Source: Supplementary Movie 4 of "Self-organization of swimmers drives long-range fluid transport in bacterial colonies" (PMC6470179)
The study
The authors grow colonies of flagellated bacteria on agar, film the cells near the colony edge, and ask how motile cells behave there and what they might do for the colony. Most of the work uses Proteus mirabilis; Escherichia coli and Bacillus subtilis are filmed for comparison.

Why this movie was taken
It is the B. subtilis comparison, to see whether what was seen in P. mirabilis is particular to that species. The strain appears to be wild-type 3610, which has flagella all over the cell. Colonies were grown on 2.0% LB agar at 30 °C and about 85% humidity for 2 to 3 h (the paper gives both times), before swarm expansion began. Single panel, phase contrast, 40x objective, no fluorescent marker. The dark strip at the top is probably bare agar, as the paper says for a similar image, with the colony below it. Recorded at 30 frames per s; the printed clock runs from 0.03 to 3.33 s. Scale bar 20 µm.

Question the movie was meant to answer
How are B. subtilis cells arranged, and how do they move, at the colony edge and farther inside?

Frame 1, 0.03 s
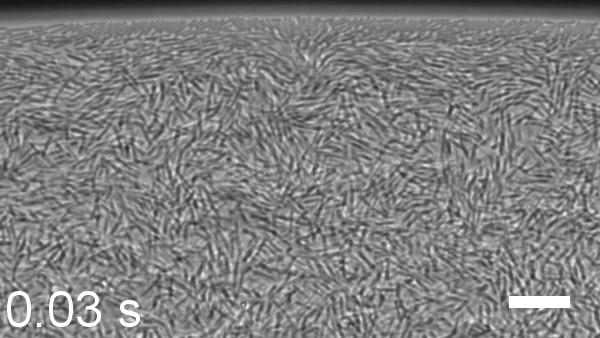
A young *Bacillus subtilis* colony lies on firm agar, its rod-shaped cells crowded into a thin layer of liquid drawn from the gel. Each rod carries many flagella, which bundle into a rotating propeller driven by proton-powered motors; when the bundle comes apart or motors reverse, the cell can change heading. In dense layers of such swimmers, collisions and the flows they generate are known to align neighbours and produce short-lived jets and whirls. At the border, surface tension and a thinning liquid film probably confine the cells, so the edge may organise them differently from the interior. The movie tests whether it does, and whether any such pattern extends beyond *Proteus*.

Already the rods are arranged differently with depth. In a rim a few micrometres wide next to the bare agar, many cells appear to point outward, though they are faint there. Just behind it, over roughly 10 to 20 µm, most rods lie nearly parallel to the edge, interrupted by one fan of cells splaying toward the border. Farther in, small groups of aligned neighbours meet at many angles, with no shared direction. Crowding and alignment alone could give such patches, so one still frame cannot say which cells are swimming.

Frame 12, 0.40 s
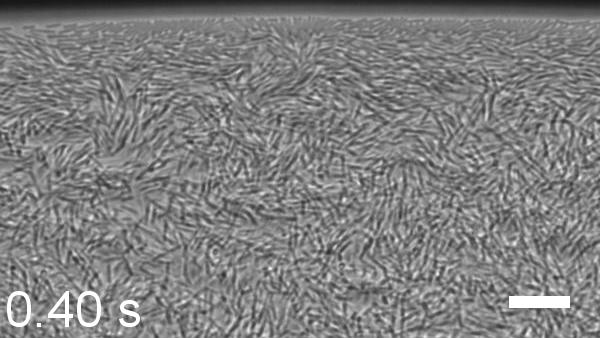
The interior cells are actively swimming. Within 0.37 s almost every patch of aligned rods has been replaced, with local headings changing in under a tenth of a second. Brownian rotation would take seconds to turn rods this long, so flagellar thrust, plus the flow and collisions it produces, must be driving the turnover. Aligned groups form, bend and dissolve, as expected of bacterial turbulence. On the left, a group pointing toward the edge has assembled, and small cell-poor gaps have opened behind it, probably because neighbours swam off together.

The edge cells keep their order longer because they travel together. Rods in the outer 6 to 8 µm run clockwise around the colony, as displayed, at about 20 to 45 µm/s. From roughly 11 to 18 µm deep, the edge-parallel rods run mostly the other way, so the band already holds two opposing lanes. Its outermost cells stand still at the fan: clockwise arrivals slow there and cells beyond it move off, as in a traffic jam. Its inner part lengthens to roughly 30 µm by 0.17 s, then shortens. The border does not measurably advance, so cells circulate along it without yet expanding the colony.

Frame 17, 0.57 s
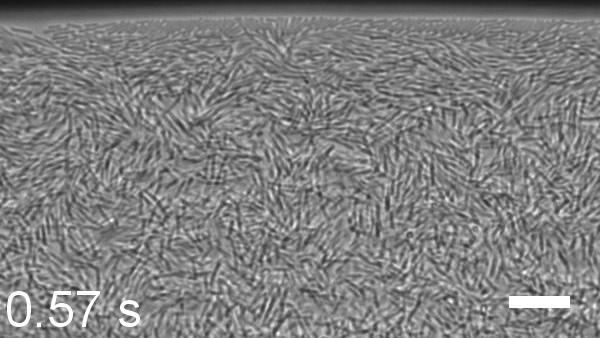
The interior swimmers keep forming and losing aligned groups, and this interval shows how briefly one lasts. The outward-pointing group on the left holds until about 0.43 s, bends and loosens by 0.47 s, and is unrecognisable by 0.50 s. Its rods probably turned as they met the edge-parallel band or crossing neighbours. The cell-poor gaps behind it mostly refill within about 0.1 s, which suggests cells or the fluid they drive move at tens of micrometres per second. Some cells may have entered from above or below, since rods crossing one another in places suggest a layer more than one cell deep.

The rim keeps flowing clockwise at roughly 15 to 35 µm/s, except at the fan, whose outermost rods still barely move. Behind them the fan pulses: it stretches inward again to roughly 30 µm at 0.50 s, bends, then shortens to a small splay a few micrometres along the edge. Cells arriving along the rim probably pile up behind the jammed ones and turn inward by turns. The border stays put.

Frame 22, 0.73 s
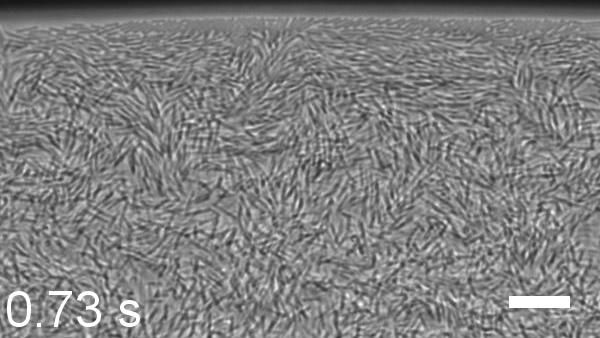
The cells rebuild aligned groups both at the border and deeper in. The fan lengthens inward for a third time, reaching roughly 25 µm by 0.70 s, and by 0.73 s is broader and tilted. The peaks, near 0.17, 0.50 and 0.70 s, are unevenly spaced, as expected if turbulent groups meet the jam by chance. Its outermost rods hardly move, while the rim just before and beyond them flows clockwise at about 20 to 40 µm/s. Just behind the rim, some cells beyond the fan run counterclockwise toward it, so the fan looks like a meeting place of opposed streams. A smaller group of steeply angled rods now also interrupts the band farther right.

At the far left, rim cells slow almost to a halt and lie flat along the border with gaps between them, so the current is thinning there. Behind them, rods leaving the band bend into a bundle lying across the edge direction, some 30 µm long by 0.70 s. Its inner end extends deeper from about 0.63 s, by cells travelling or by alignment spreading; which way its cells swim is unclear. New cross-hatched patches support overlapping layers. The border does not move.

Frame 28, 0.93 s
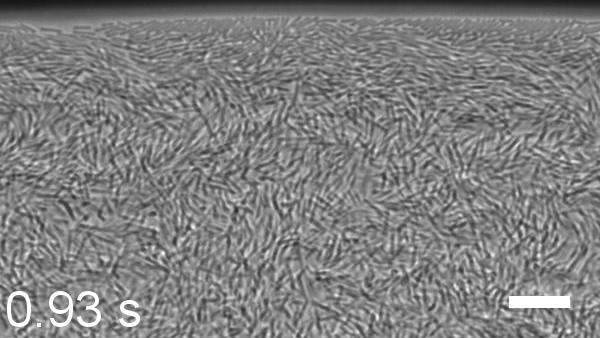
The swimmers near the border settle back into a more continuous edge-parallel band as the disturbances crossing it fade. The fan shortens from 0.77 s and by 0.93 s is a small splay confined to the outermost several micrometres, its third retreat at the same site. Its outermost rods have still hardly moved, while clockwise rim cells leave its far side at 30 to 45 µm/s. The smaller steep group farther right is gone within about 0.1 s, and rods there now form a band that arches away from the border at its far end. Rim cells at that end slow to about 10 µm/s or less, so the current is uneven along the edge.

The left bundle holds until about 0.83 s, bends at 0.87 s and has dissolved by 0.93 s. Roughly 11 to 18 µm deep, the counterclockwise lane is again detectable, though weaker and more broken than the rim. Interior patches keep changing within a few hundredths of a second. Confinement probably restores order along the edge after each disruption, whereas interior swimmers have no such boundary to align them. The border still does not advance.

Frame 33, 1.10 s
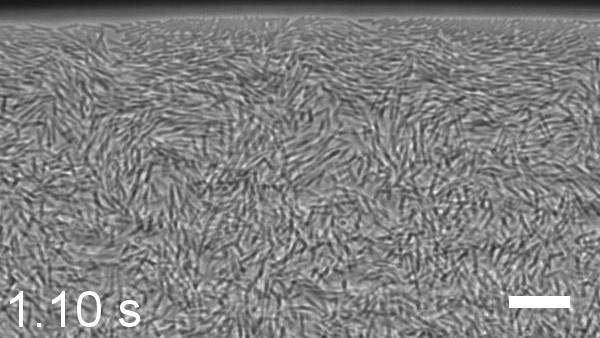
The swimmers break up the edge-parallel band again, so the order restored by 0.93 s lasted only about a tenth of a second in places. On the left, steep rods cut into the band from about 1.00 s and reach close to the rim by 1.10 s. Rim cells on the far side of this site have reversed, running counterclockwise at about 35 µm/s while those on its near side keep going clockwise, and gaps open between the parting rods. At the old fan site the border splay stays small, but steep rods line up behind it from 1.00 s, making a bent inward extension of roughly 20 µm. There, clockwise cells arrive from one side and, just behind the rim, counterclockwise cells from the other, so they probably turn inward together.

Deeper on the left, neighbours assemble an arch between about 1.03 and 1.10 s: edge-parallel rods across its outer side curve into steep rods on its flanks, spanning roughly 25 µm. This could be part of a whirl, in which flow and collisions turn cells together, but orientation alone does not show circulation. A sparser patch just inward persists from 0.97 s, so not every gap refills within 0.1 s. The border remains fixed.

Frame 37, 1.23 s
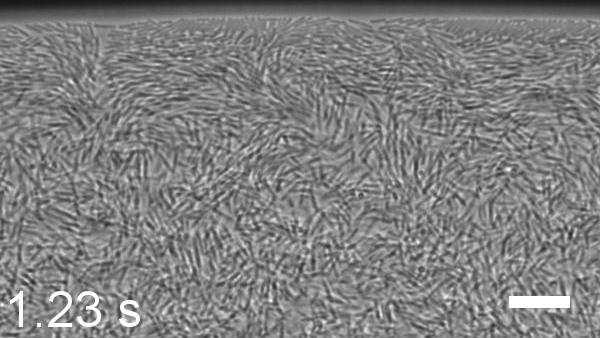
The swimmers reorganise the edge-parallel band into one broad arch. Between 1.17 and 1.23 s its rods bow toward the border and slope inward at both ends, spanning about 70 µm, while the smaller arch behind them loses its steep flanks. Its outer few micrometres flow clockwise at about 25 µm/s between two different kinds of site. On the left, steep rods reach the rim at a sharp junction where the rim parts: cells beyond it run counterclockwise at 50 to 60 µm/s. At the other end, the old fan widens again and joins a slanting inward extension roughly 30 µm long. Just behind the rim there, clockwise cells meet counterclockwise ones coming at about 40 µm/s.

The opposing lane has therefore reached the outer few micrometres at both ends, squeezing the clockwise lane between. The fan's outermost rods remain nearly stuck, which helps explain why the flow returns to this site.

Deeper in, steep rods fill the sparse patch by about 1.17 s. Another steep group, some 25 µm long, survives the whole interval, so some interior patches outlast the usual few hundredths of a second. The border stays fixed.

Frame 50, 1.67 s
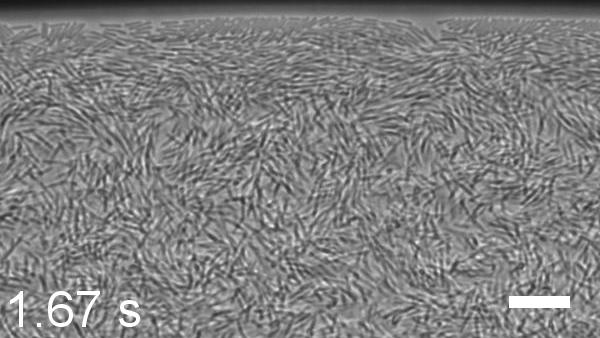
The left disrupted site develops into a stream of rods running deep into the colony and curling into a whirl. From 1.23 to 1.37 s the steep rods lengthen from about 30 to over 50 µm behind the rim, and at 1.43 s their inner part curves around a sparse patch roughly 30 µm across. About 20 to 40 µm deep the rods move inward along the stream at some 30 to 40 µm/s, and rods on the far side of the patch move mainly outward, so the whirl probably turns clockwise. Alignment lengthens faster than that, so it probably also spreads through neighbours. By 1.53 s the ring has opened into an arch, and crossing rods then break up much of it. At the rim above, cells keep parting to either side.

As the stream detaches from the border, its splay shrinks. The jammed fan also loosens: its outermost rods join the clockwise current from about 1.2 s. Farther right, counterclockwise cells occupy the rim at up to about 70 µm/s, beside cells still going clockwise. From about 1.53 s slanting rods mark this parting, and from about 1.60 s a cell-free pocket opens there, some 8 µm wide by 1.67 s. The border does not follow.

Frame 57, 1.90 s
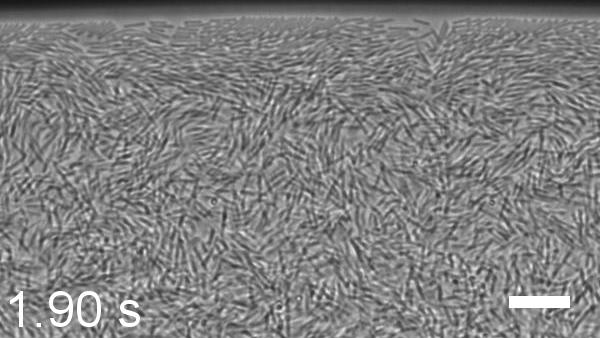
The parting streams widen the rim pocket, then begin to lose their hold on it. From 1.67 to 1.83 s the cell-free opening grows from about 8 to 20 µm along the border and narrows inward, with only a few slanting rods crossing it. Cells on its left side move counterclockwise at about 45 µm/s while those on its right move clockwise at about 15 µm/s, so it empties because neighbours leave in opposite directions, as where the rim parted earlier on the left. The border does not retract at the pocket, so liquid probably still fills it.

By 1.90 s clockwise rim cells coming from the left have reached the pocket, replacing the counterclockwise ones, and rods from both sides tilt into it as a V, reaching roughly 15 to 20 µm behind the rim. The old left splay flattens into edge-parallel rods as its cells turn clockwise again, so most of the rim now shares one direction.

Deeper on the left, steep rods give way to slanting ones by 1.83 s, then become more cross-hatched by 1.90 s, so interior turnover continues.

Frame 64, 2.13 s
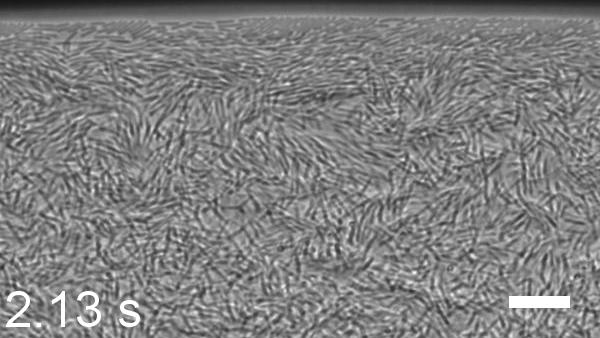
The swimmers close the rim pocket and restore a mostly continuous edge-parallel band, so the depletion was a transient imbalance rather than a lasting hole. Clockwise cells fill it from the left, advancing at roughly 35 to 60 µm/s, and by 2.10 s the whole visible rim runs clockwise. The slanting V thins by 1.97 s, and by 2.03 s edge-parallel rods cross the site, leaving the disorder farther inside. A few steep rods remain across the band on the left from 2.03 s, showing that individual cells can still lie across their neighbours. Just behind the rim there, cells run counterclockwise, so the clockwise lane is only about 4 µm wide.

Behind the closed site, oblique rods gather from about 2.03 s and by 2.13 s form a splay roughly 20 to 30 µm from the border. Beside it, neighbours align into a slanting sheet about 50 µm long by 2.07 to 2.13 s, many of them apparently moving counterclockwise and outward along it. On the left, about 40 µm deep, a fan opening toward the edge becomes clear at 2.13 s, and its rods move mainly inward, as where streams join. Deeper still, patches stay smaller and cross-hatched, and the border remains fixed.

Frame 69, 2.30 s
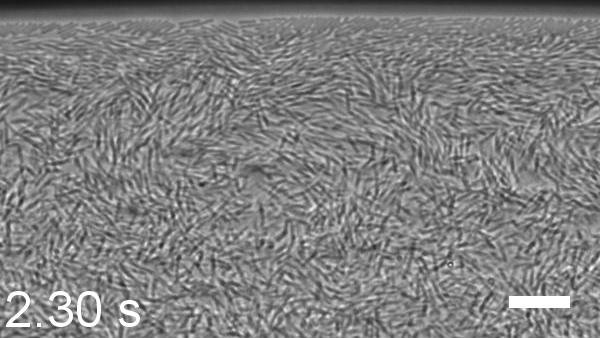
The swimmers join two separate fans into one broad arch, the largest coherent pattern since the ring at 1.43 s. Behind the closed pocket, the splay becomes a clear fan by 2.17 to 2.20 s, then its rods bend to one side by 2.23 s and merge with the neighbouring slanting sheet. The left fan meanwhile loosens into parallel, oblique rods. By 2.27 to 2.30 s these two sets form the flanks of a dome roughly 90 µm wide, with edge-parallel rods across its top. The fans probably marked borders between whirl-like domains that are now sheared into a common curve.

Outside the dome, the rim runs clockwise without a break at about 25 to 45 µm/s. On the right this lane now reaches about 12 µm deep, while on the left cells 6 to 12 µm deep run counterclockwise. The dome forms under this moving rim, so the edge-parallel layers do not all travel together.

At the dome's left shoulder, slanting rods running in from the rim meet its outer cells in a new junction from about 2.23 s. Deeper in, a steep group is broken up by crossing rods by about 2.20 s, so long-range order stays strongest within some 50 µm of the border, which remains fixed.

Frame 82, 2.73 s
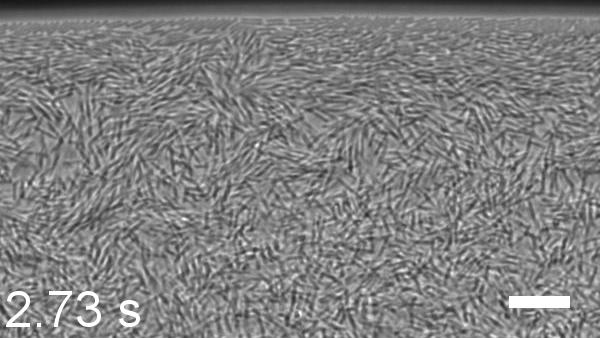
The swimmers first widen the dome, then break it at its crest, ending the merged pattern within about 0.3 s. By 2.50 s its flanks span roughly 120 µm and its top has moved closer to the rim. By 2.60 s rods at the crest turn steep, and by 2.67 to 2.73 s they form a fan reaching about 25 µm inward, with edge-parallel rods beside it. The outer rim keeps running clockwise past this fan at about 25 to 50 µm/s, so it is not a jam like the first one. Just behind the rim, cells run counterclockwise on the fan's left and clockwise on its right. Such parting suits a jet arriving from the interior, but the fan's own direction is unclear. *B. subtilis* pushes fluid out fore and aft, and in theory such flows amplify bends in aligned pushers, so buckling remains possible.

On the left, two opposing lanes lie side by side: about 4 µm of clockwise rim at some 45 µm/s, then cells about 5 to 9 µm deep going counterclockwise faster still. Deeper, the left flank straightens into a stream by 2.60 s, reaching roughly 65 to 70 µm from the border by 2.73 s, with rods moving inward at about 20 µm/s. A sparse patch opens beside it, while the interior to the right stays cross-hatched. The border remains fixed.

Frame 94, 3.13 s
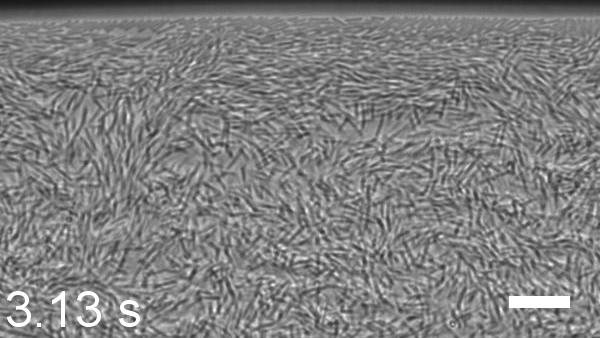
The swimmers replace the buckled crest with a new stream. The fan at the crest splits from a neighbouring slanting group by 2.80 s and is gone by about 2.87 s. That second group, some 20 µm to its left, moves outward along its rods at about 20 µm/s, steepens, and by 2.93 s forms a column reaching roughly 40 µm inward. By 3.13 s the column extends about 55 µm, narrow where it crosses the edge-parallel band, then broadening behind it. Cells 5 to 9 µm deep run counterclockwise at about 60 µm/s on its left and clockwise at 25 to 40 µm/s on its right, and small cell-free wedges open between them. The column therefore probably feeds both lanes from the interior, at least near the border. The outermost few micrometres run clockwise straight past it.

The old left flank steepens and is crossed by other rods by 2.93 s. A small curl of rods there around 3.00 s, possibly a brief whirl, is lost by 3.07 s.

To the right of the stream, the edge-parallel band stays coherent to roughly 25 to 30 µm deep, its outer 12 µm or so flowing clockwise. A sparse patch opens along its inner side, perhaps where shear thins the cells. Slanting rods interrupt the band farther right by 3.13 s, while the border stays fixed.

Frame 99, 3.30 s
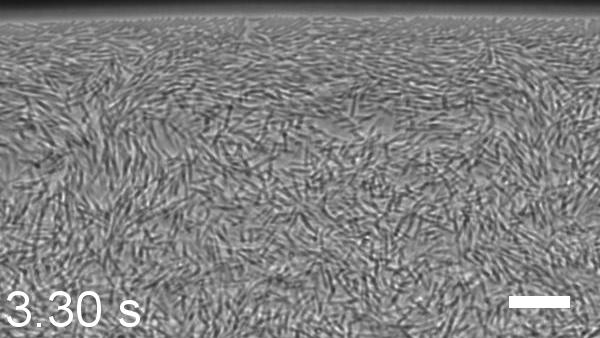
The swimmers bend the edge-parallel band into another broad arch, now anchored by steep streams at both ends. On the right, the slanting rods that interrupted the band steepen from about 3.20 s, and by 3.30 s they run roughly 50 µm inward from a sharp junction near the rim. On the left, the existing stream widens to about 40 µm, and its rods converge in a funnel some 65 µm deep, beyond which crossing cells break up the order. Deeper than about 25 to 35 µm, rods in both streams move mainly inward. Its slanting link to the rim is mostly replaced by edge-parallel rods by 3.30 s.

The arch spans roughly 130 µm, so such large patterns can re-form within about half a second of buckling. Its outer 12 µm or so moves clockwise along most of the field, reaching 40 to 55 µm/s at the rim, about twice its typical speed early on. Only at the far left do counterclockwise cells still lie close behind the rim. The sparse patch under the band persists, perhaps kept open by shear.

Over the whole movie, the rim current slows at jams, reverses briefly and then recovers, while the interior stays turbulent. The border shifts outward by only about 0.5 µm, which slow spreading or stage drift could explain.

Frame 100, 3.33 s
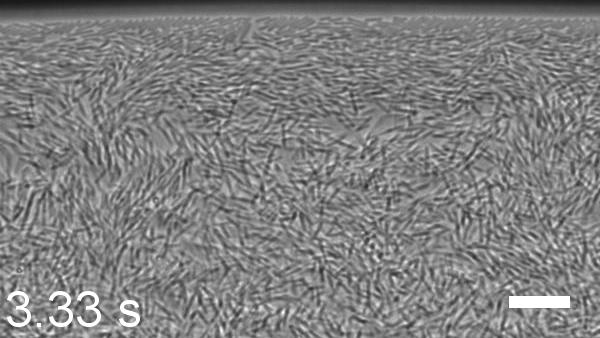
The swimmers keep the same large pattern over this single 0.03 s step, though the rods within it have already shifted. The arch still joins its two steep streams, and the left funnel stays near its previous depth while rods on its right flank line up more evenly. The right junction looks less sharp where slanting rods blend into the band, but one frame cannot show whether that will last. The sparse patch remains and the border does not move.

At 40 to 50 µm/s, a rim rod moves about 1.5 µm per frame, less than half its length, so rim cells can be followed from one frame to the next. Deeper rods cross, overlap and turn, so their paths are lost sooner and only their common drift can be read.

The movie supports two adjacent lanes at the edge: a clockwise rim roughly 4 to 12 µm wide and, just inside it, a counterclockwise lane that is weaker on average and more broken, backed by a turbulent interior. Whether both lanes continue around the whole colony lies outside this field.

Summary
B. subtilis* rods, probably propelled by flagella in a thin liquid film, form a directed edge current backed by turbulence. The rim, outward-tilted or edge-parallel and roughly 4 to 12 µm wide, runs clockwise as displayed, at about 20 to 45 µm/s early and 25 to 55 µm/s late. Just inside it, often 11 to 18 µm deep but closer to the border in places, edge-parallel rods run mostly counterclockwise. Deeper patches are nearly all replaced within 0.4 s.

The rim current is disturbed and recovers. At a fan, its outermost rods stay jammed for about 1.2 s while opposed streams meet behind them. From about 1.0 to 1.8 s, counterclockwise cells take over the rim at two sites. Where the rim parts, gaps open on the left, and a pocket farther right appears at about 1.60 s, reaches some 20 µm, and is refilled by clockwise cells by 2.03 s. A stream curls into a probably clockwise whirl near 1.43 s. Arches about 90 and 130 µm wide form by 2.30 and 3.30 s; the first breaks at its crest by 2.73 s, without stopping the rim. The border shifts outward by only about 0.5 µm, which could be drift, so this activity mainly circulates cells.

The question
The movie largely answers it. Rods mostly lie parallel to the edge from a few to about 20 µm deep, and deeper cells form short-lived patches at many angles. Edge cells move in two adjacent, opposing lanes: a strong clockwise rim and a weaker, interrupted counterclockwise lane. They are clearest on the left from about 2.3 to 3.1 s, where a 4 µm rim at some 45 µm/s borders cells going the other way at about 60 µm/s. Steep streams link them to the interior. The same pattern as in *P. mirabilis* therefore seems likely, but 200 µm of edge and 3.3 s cannot show that either lane encircles the colony or lasts.

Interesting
First, the rim has a preferred direction. *E. coli* curves clockwise near a solid surface and counterclockwise near a liquid-air interface (PMC4438609), so flagellar handedness could turn *B. subtilis* one way at the border, and the inner lane could be its return flow. Clockwise rim motion in the companion *E. coli* movie fits. Confidence in the direction is high, in the cause low; track sparse labelled cells around whole colonies and note which surface they swim against.

Second, jams stop the rim locally but dissolve. In *E. coli* swarms, jammed cells escape by backing up (PMC7326100), and in the companion movie of smooth-swimming *B. subtilis* the rim cells stay put. Reversals may therefore keep the current open. Confidence is moderate; follow single rods leaving a fan in strains that differ in motor switching.

Third, gaps open where rim streams part, and sparse patches lie along the band's inner side (2.73–3.33 s). Parting clearly empties the rim; shear may thin the inner side, although vertical movement could too. Arch breakage by a bend instability is also possible but unproven. Map density and velocity together, with optical sections through labelled cells.

